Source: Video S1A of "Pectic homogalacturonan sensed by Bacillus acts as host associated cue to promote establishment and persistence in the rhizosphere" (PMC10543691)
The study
The authors grow B. velezensis strain GA1 in a liquid medium that mimics tomato-family root exudates, with or without homogalacturonan (HG, the backbone of plant cell wall pectin), and test how the bacterium's behaviour, gene expression and metabolite production compare.

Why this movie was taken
It is one of a pair filmed at an early stage of culture in a microplate, 7 h after inoculation, one without and one with 0.1% HG. By its video title and file order this is the control medium without HG; the main text swaps the two labels, so the condition is not fully certain. Wild-type GA1, unlabelled, bright field on an inverted microscope (20x objective, 20 ms exposure); no fluorescent marker, and grey levels are only optical contrast. Single panel. The time between frames is not stated and no clock is printed. Scale bar 10 µm.

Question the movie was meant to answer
At this stage of culture, how are the bacterial cells arranged, and how much, if at all, do they move?

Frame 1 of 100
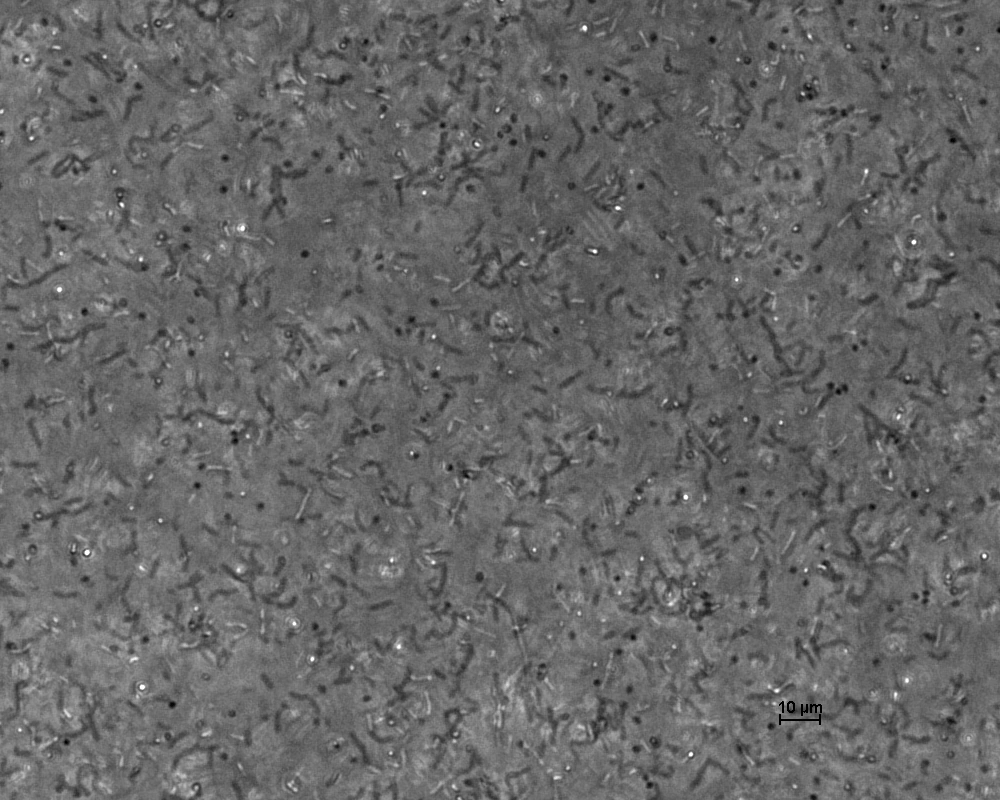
The system is a young liquid culture of *Bacillus velezensis* GA1, a rod-shaped soil bacterium that colonises plant roots. It is growing on a root exudate-like medium, probably without the pectin backbone HG. In the close relative *B. subtilis*, growing cells switch between two states. Motile cells make flagella, along with the autolysins that cut sister cells apart, so they swim singly or in pairs. Sessile cells repress both, stay joined in chains, and can go on to secrete matrix that binds them into biofilm. Cell arrangement and movement therefore both help show which programme the population is running, and the paired movies ask whether HG shifts that balance.

At 7 h the population is dense but dispersed: most cells are separate rods a few micrometres long or short end-to-end pairs, with some bent chains of roughly 10–15 µm, where daughters probably divided without separating. A few loose clusters occur, but no continuous mat or large aggregate is present. Cells lie at several depths, which makes some dark and others bright; many round dots are probably rods seen end-on, though spores or debris cannot be excluded. This mixture suggests largely planktonic growth, but one frame cannot show whether the cells swim.

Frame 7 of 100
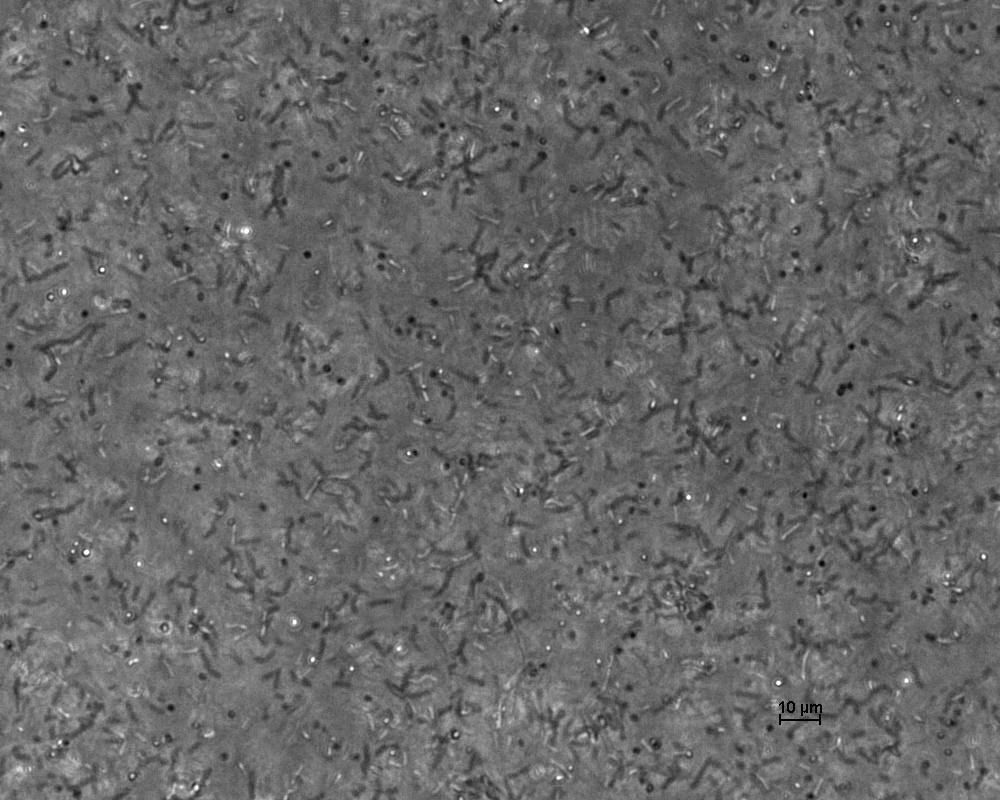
A minority of cells are swimming while most only jostle. Near the left edge, a rod about 7 µm long travels some 12 µm along its own long axis over these six steps, about 2 µm per frame and almost straight. A rod driven from behind by rotating flagella moves this way; Brownian motion does not hold one direction for so long. Most other free rods and bent chains turn and shift by only a few tenths of a micrometre per frame, as expected from thermal motion.

Neighbours such as a rod beside the loose cluster, a looped pair and several round bodies barely move, which rules out stage drift, and the lack of a shared direction argues against bulk flow. The stationary cells have probably settled on or stuck to the well bottom; round bodies that hold position could be rods anchored by one pole, or spores or debris. The loose cluster persists while its outline and interior change, so its members are probably not firmly bound by matrix. No larger aggregate forms, which supports largely planktonic growth.

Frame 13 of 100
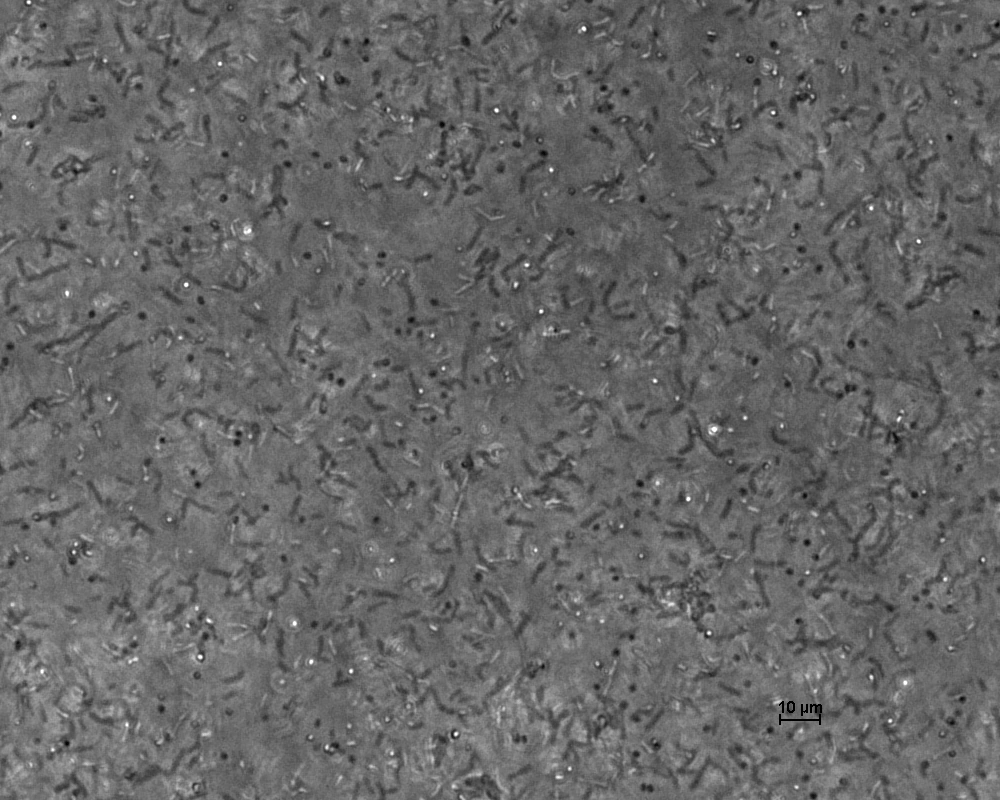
The population keeps mixing without assembling, by a combination of random jostling and a few directed runs. In the upper left, a rod about 7 µm long advances roughly 7 µm along its own axis between frames 9 and 13, past cells that stay put, which supports flagellar swimming for some cells. Most other free rods and bent chains make short, uncoordinated steps that Brownian motion can explain.

The star-shaped group of rods above the centre of the field comes apart into a few rods lying side by side, and the loose cluster first tightens and then opens into a more ragged patch. A firmly matrix-bound aggregate would be expected to hold its shape, so these members probably adhere weakly or simply crowd together.

The looped pair, several round bodies and a thin, segmented straight filament, probably a chain stuck to the well bottom, hold position. Chains persist alongside single rods, so cell separation remains incomplete in part of the population.

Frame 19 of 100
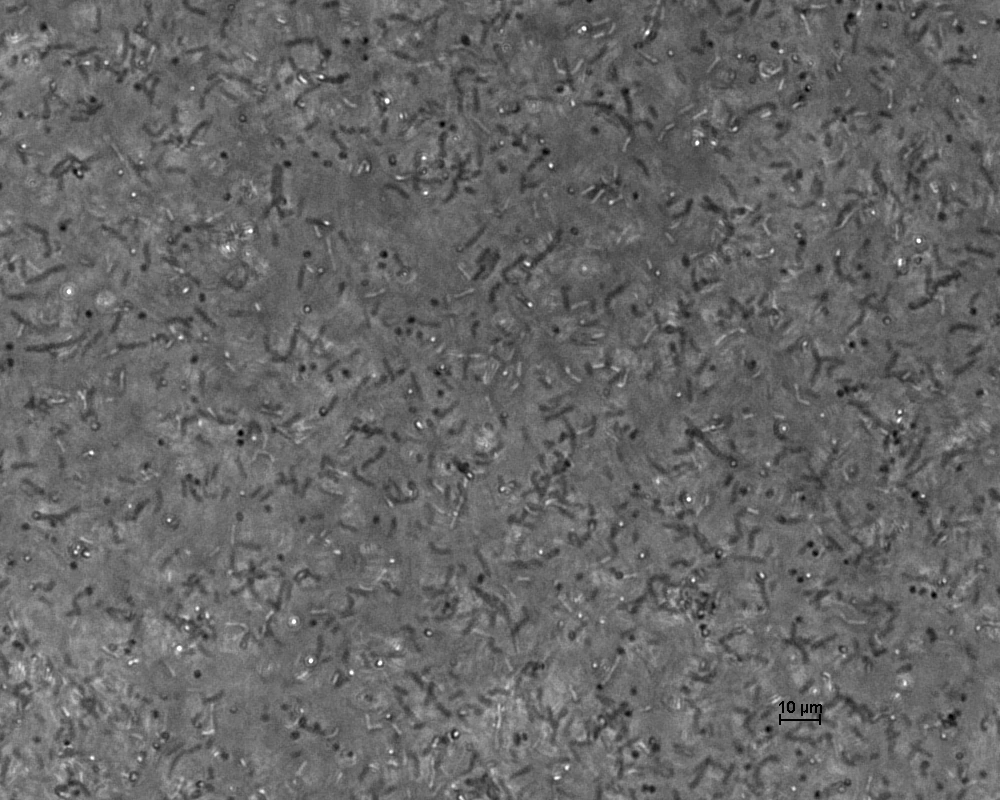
The culture stays dispersed but partly settled: a few cells swim, most jostle, and a subset remains held near the well bottom. Left of the middle of the field, a rod slides out from beside two pale rods and moves about 5 µm along its own axis from frame 15 to the end, leaving those neighbours where they were. Such a run, against still neighbours, fits flagellar swimming better than flow or Brownian motion. Most other displacements remain short and uncoordinated.

The looped pair, the thin segmented filament and a few round bodies keep their places. The rods lying side by side above the centre also stay together throughout, perhaps because they are stuck to the plastic.

The loose cluster keeps its position while its outline and interior rearrange, which suggests weak cohesion around a few anchored cells. Just above it, a bent chain straightens while one end stays near the same spot, as expected if that end is attached and the rest is free to swing. No growing aggregate appears.

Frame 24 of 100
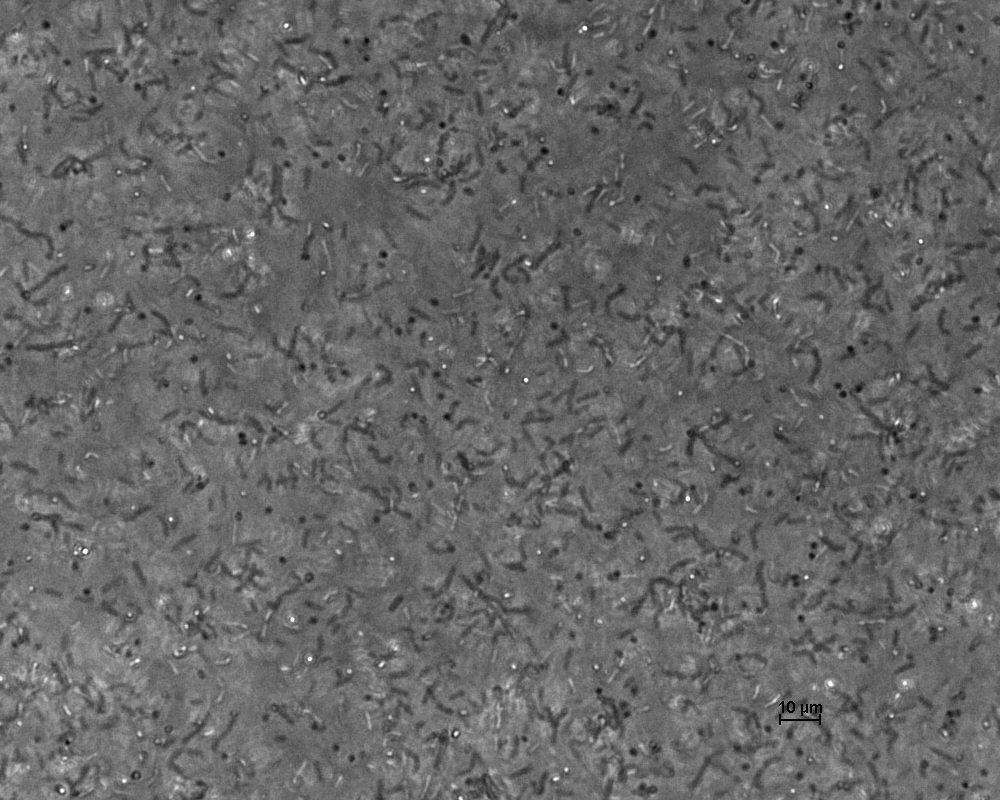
The settled fraction seems to act as a set of temporary contact points, with free cells meeting and leaving it, but this exchange produces no net aggregation. Right of centre, a straight chain stays in place while another rod lies against its upper end, forming a V through the final frames. Above and to its right, a three-armed group persists briefly, then gives way to a single hooked chain about 10 µm long. Probably one arm drifted off and the remaining chain bent, though a change of depth could also hide a cell.

Directed movement continues in a few cells: above and left of centre, a rod that has left a curved group crosses a clear area lengthwise, covering about 7 µm in this interval. The looped pair, the side-by-side rods and the thin filament still hold, and the loose cluster stays put with a changing outline, which supports weak, local adhesion over matrix binding. Most free rods and chains turn and shift at random, so the population mixes swimmers with cells that only diffuse.

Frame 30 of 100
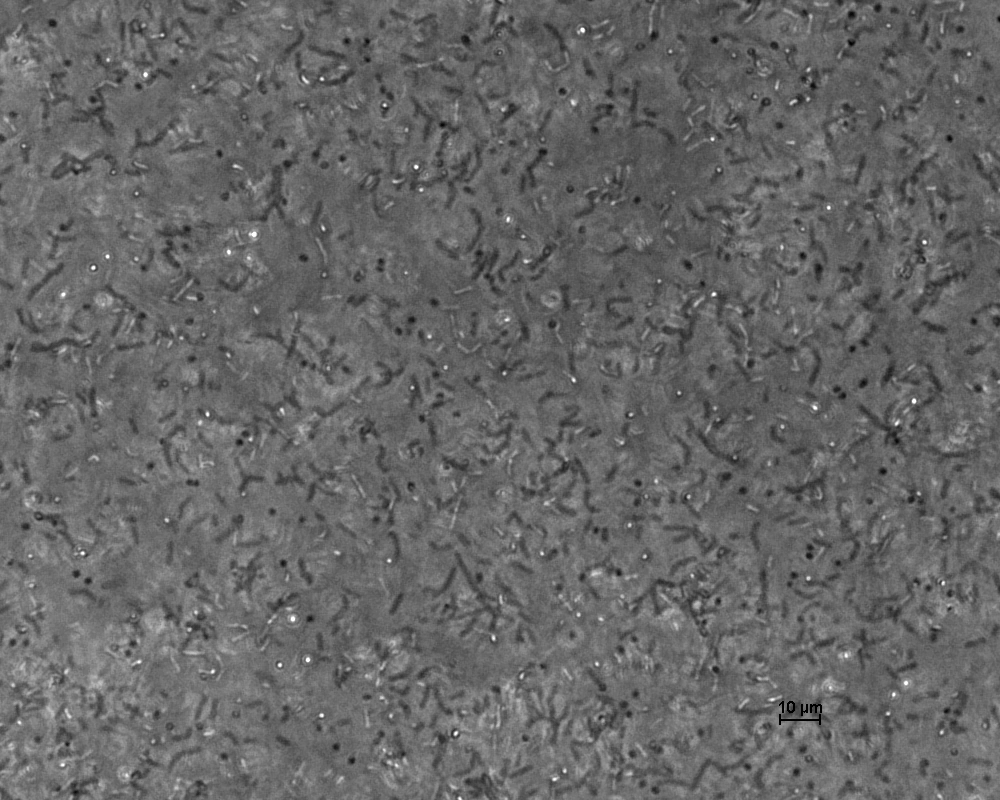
The settled cells keep gaining and losing neighbours, so adhesion here still looks local and reversible. The V right of centre opens up: its straight chain stays put, while the companion rod at its upper end turns pale and shifts off the tip, probably by lifting away from the bottom. Farther right, another straight chain holds its place, with small round bodies at its lower end, while a bent chain above it changes from an open angle to an arch.

Some short chains swim. In the upper right, one about 9 µm long begins to move along its own axis and covers roughly 5 µm by the end, so daughters that have not separated can still travel. The loose cluster remains in place but extends a ragged tail over the last few frames; cells may be joining it or loosening from it. The looped pair and side-by-side rods still hold. Other free cells reshuffle at random, and no aggregate spreads through the population.

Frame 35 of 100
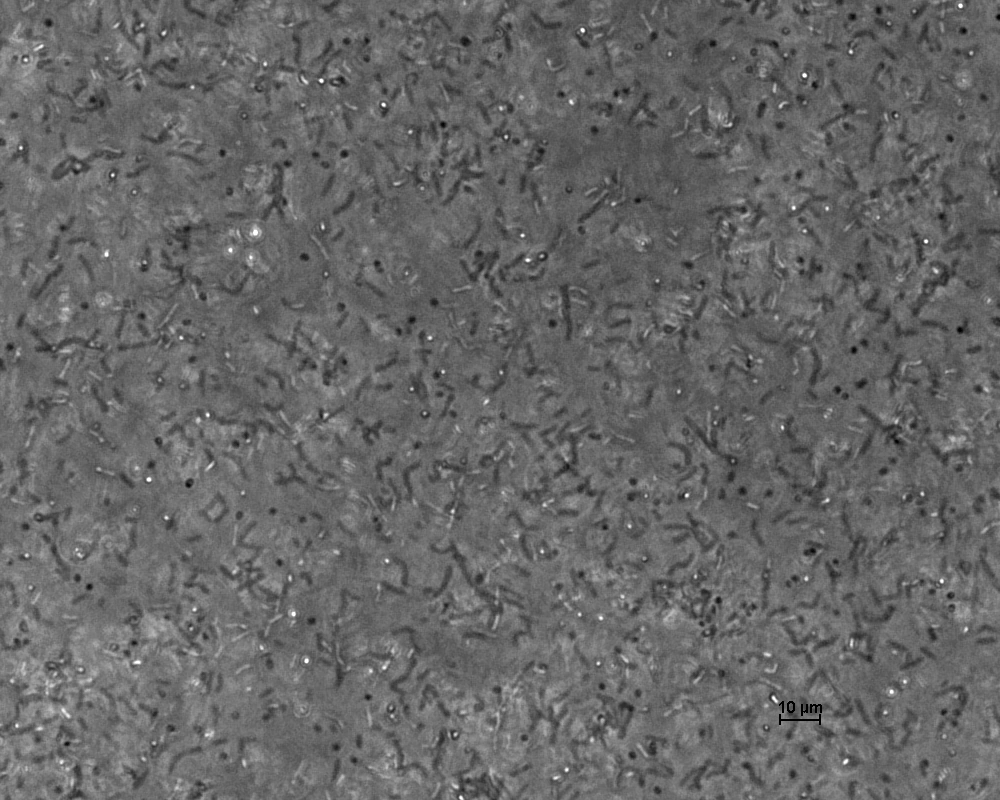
A chain of joined cells moves under what looks like its own power. Above the centre of the field, a straight chain about 12 µm long comes clearly into view and then slides along its own axis, about 4–5 µm between frames 32 and 35, until its upper end overlaps a shorter rod that does not move. Cells around it show no matching drift, so flagellar propulsion of the whole chain is the likeliest cause. In the upper right, the short chain that had begun to move continues lengthwise. Failure to separate therefore does not by itself stop movement.

The loose cluster draws in or loses the ragged tail and ends as a scatter of round bodies and short rods. Some rods may have tipped end-on, so this does not show conversion to spores. The tail was a passing rearrangement, not lasting growth.

The two straight chains on the right, the looped pair and the side-by-side rods stay put, while the arched chain turns pale, probably by changing depth. Most free cells still reshuffle at random.

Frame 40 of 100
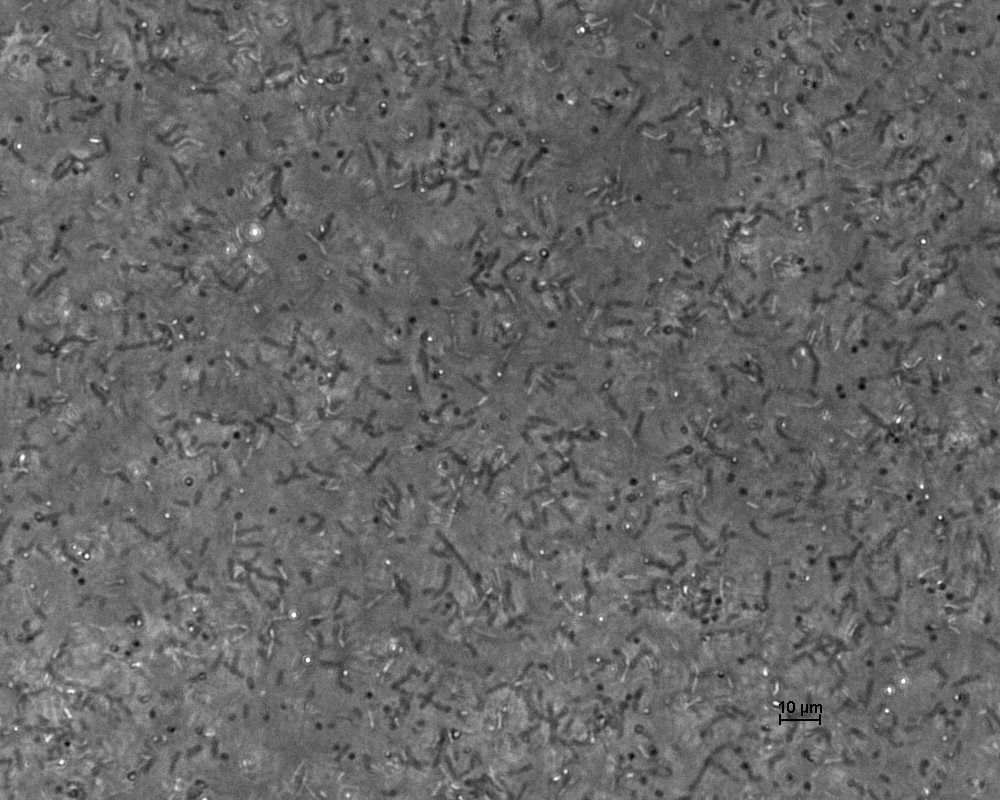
Moving chains pass among cells that stay attached. The chain above the centre keeps sliding along its own length past the stationary rod and can no longer be told apart from its neighbours by the third frame, so it moved on. The older chain from the V, right of centre, fades as several rods cross it but is still faintly visible in the same place at the end, so it remains settled. Farther right, the chain with round bodies at its lower end does not move.

Left of centre, in the lower half, a long chain straightens, with roughly 17–19 µm in focus, while its upper end advances about 4 µm. Its lower end lies among other rods and is hard to place, so attachment there is not shown; slow propulsion along its length fits as well.

Several rods near the loose cluster draw into a small star-shaped group in the last three frames, perhaps a chance meeting. The cluster, looped pair, side-by-side rods and thin filament keep their places, and no aggregate spreads.

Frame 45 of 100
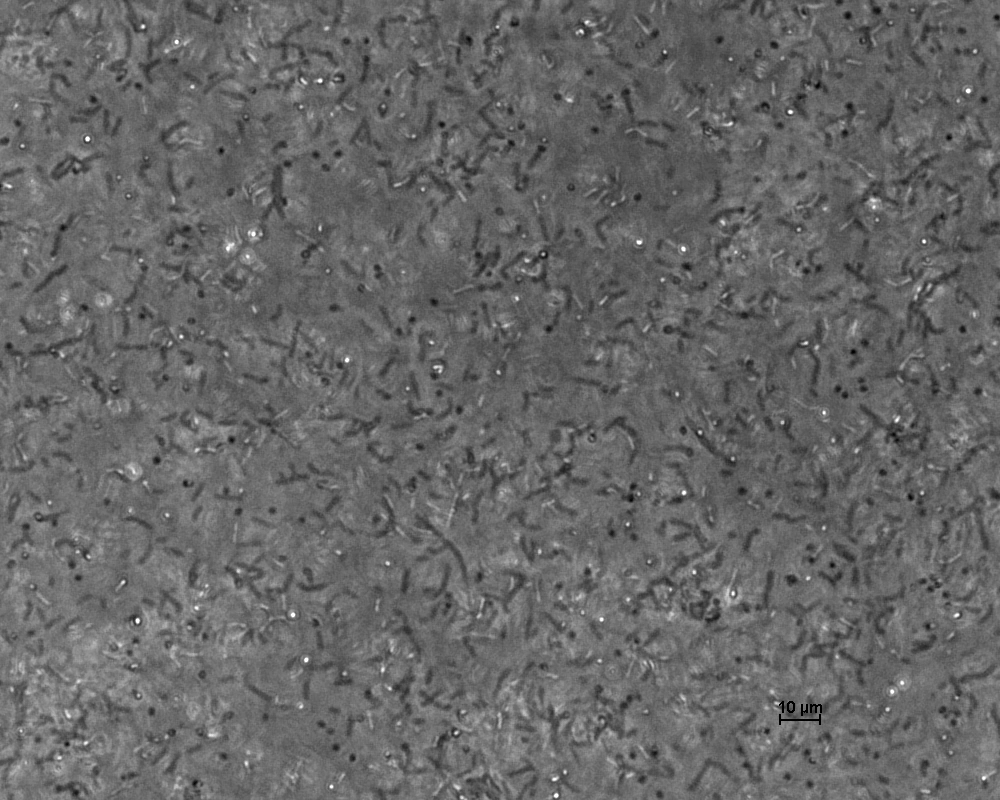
The long chain left of centre bends and creeps forward, so it looks mobile, not tethered. Straight at the start, it bows into an arc over the next few frames and stays curved while its upper end leads by a few micrometres and its lower end also shifts. Septum-jointed chains can flex, so thermal or flagellar forces could bend it; the forward shift of the whole chain weakens my suggestion of one-end attachment.

Right of centre, the settled chain that had formed one arm of the V regains its contrast, about 12 µm long and in its old place, as the rods that crossed it move off. This shows that a chain can fade for several frames without detaching. The star-shaped group opens out, supporting a chance meeting, while the loose cluster draws tighter without clearly gaining cells.

The looped pair, side-by-side rods, thin filament and far-right chain hold. Most free cells shift only slightly and at random, and no aggregate spreads.

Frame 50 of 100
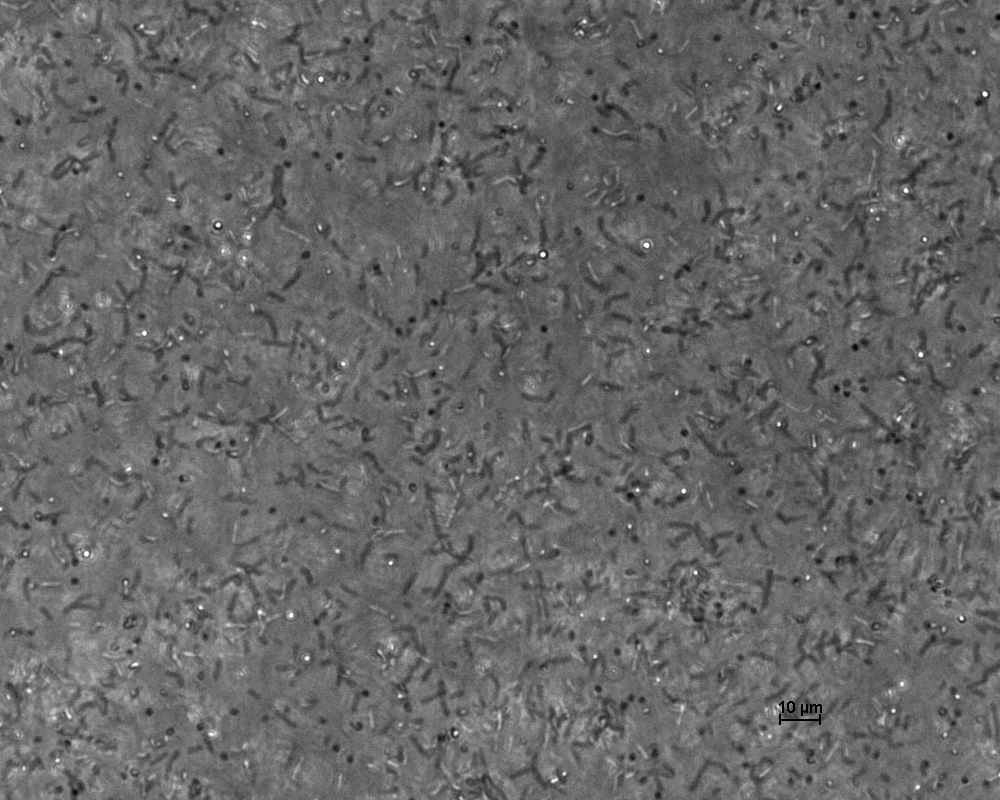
One long chain is travelling past cells that stay attached. Left of centre, the long chain loses its arc and straightens over about two frames, then advances along its own length; its leading upper end gains about 8 µm in this interval while the thin filament beside it stays put. By the last frame its upper part is faint but still traceable and its lower end is hooked, so the chain has tilted and bent, with no sign of breakage. Steady lengthwise travel next to still neighbours fits flagellar propulsion better than drift or Brownian motion. In the upper half, a shorter chain of about 10 µm also moves lengthwise from frame 47 on.

In the upper left, a thick body, perhaps two rods side by side, keeps its place while a pale, thin chain appears by its lower end midway through and stays, another local contact. The loose cluster reopens into scattered round bodies and short rods, so its earlier tightening was not consolidation. The looped pair, side-by-side rods, far-right chain and settled chain right of centre hold.

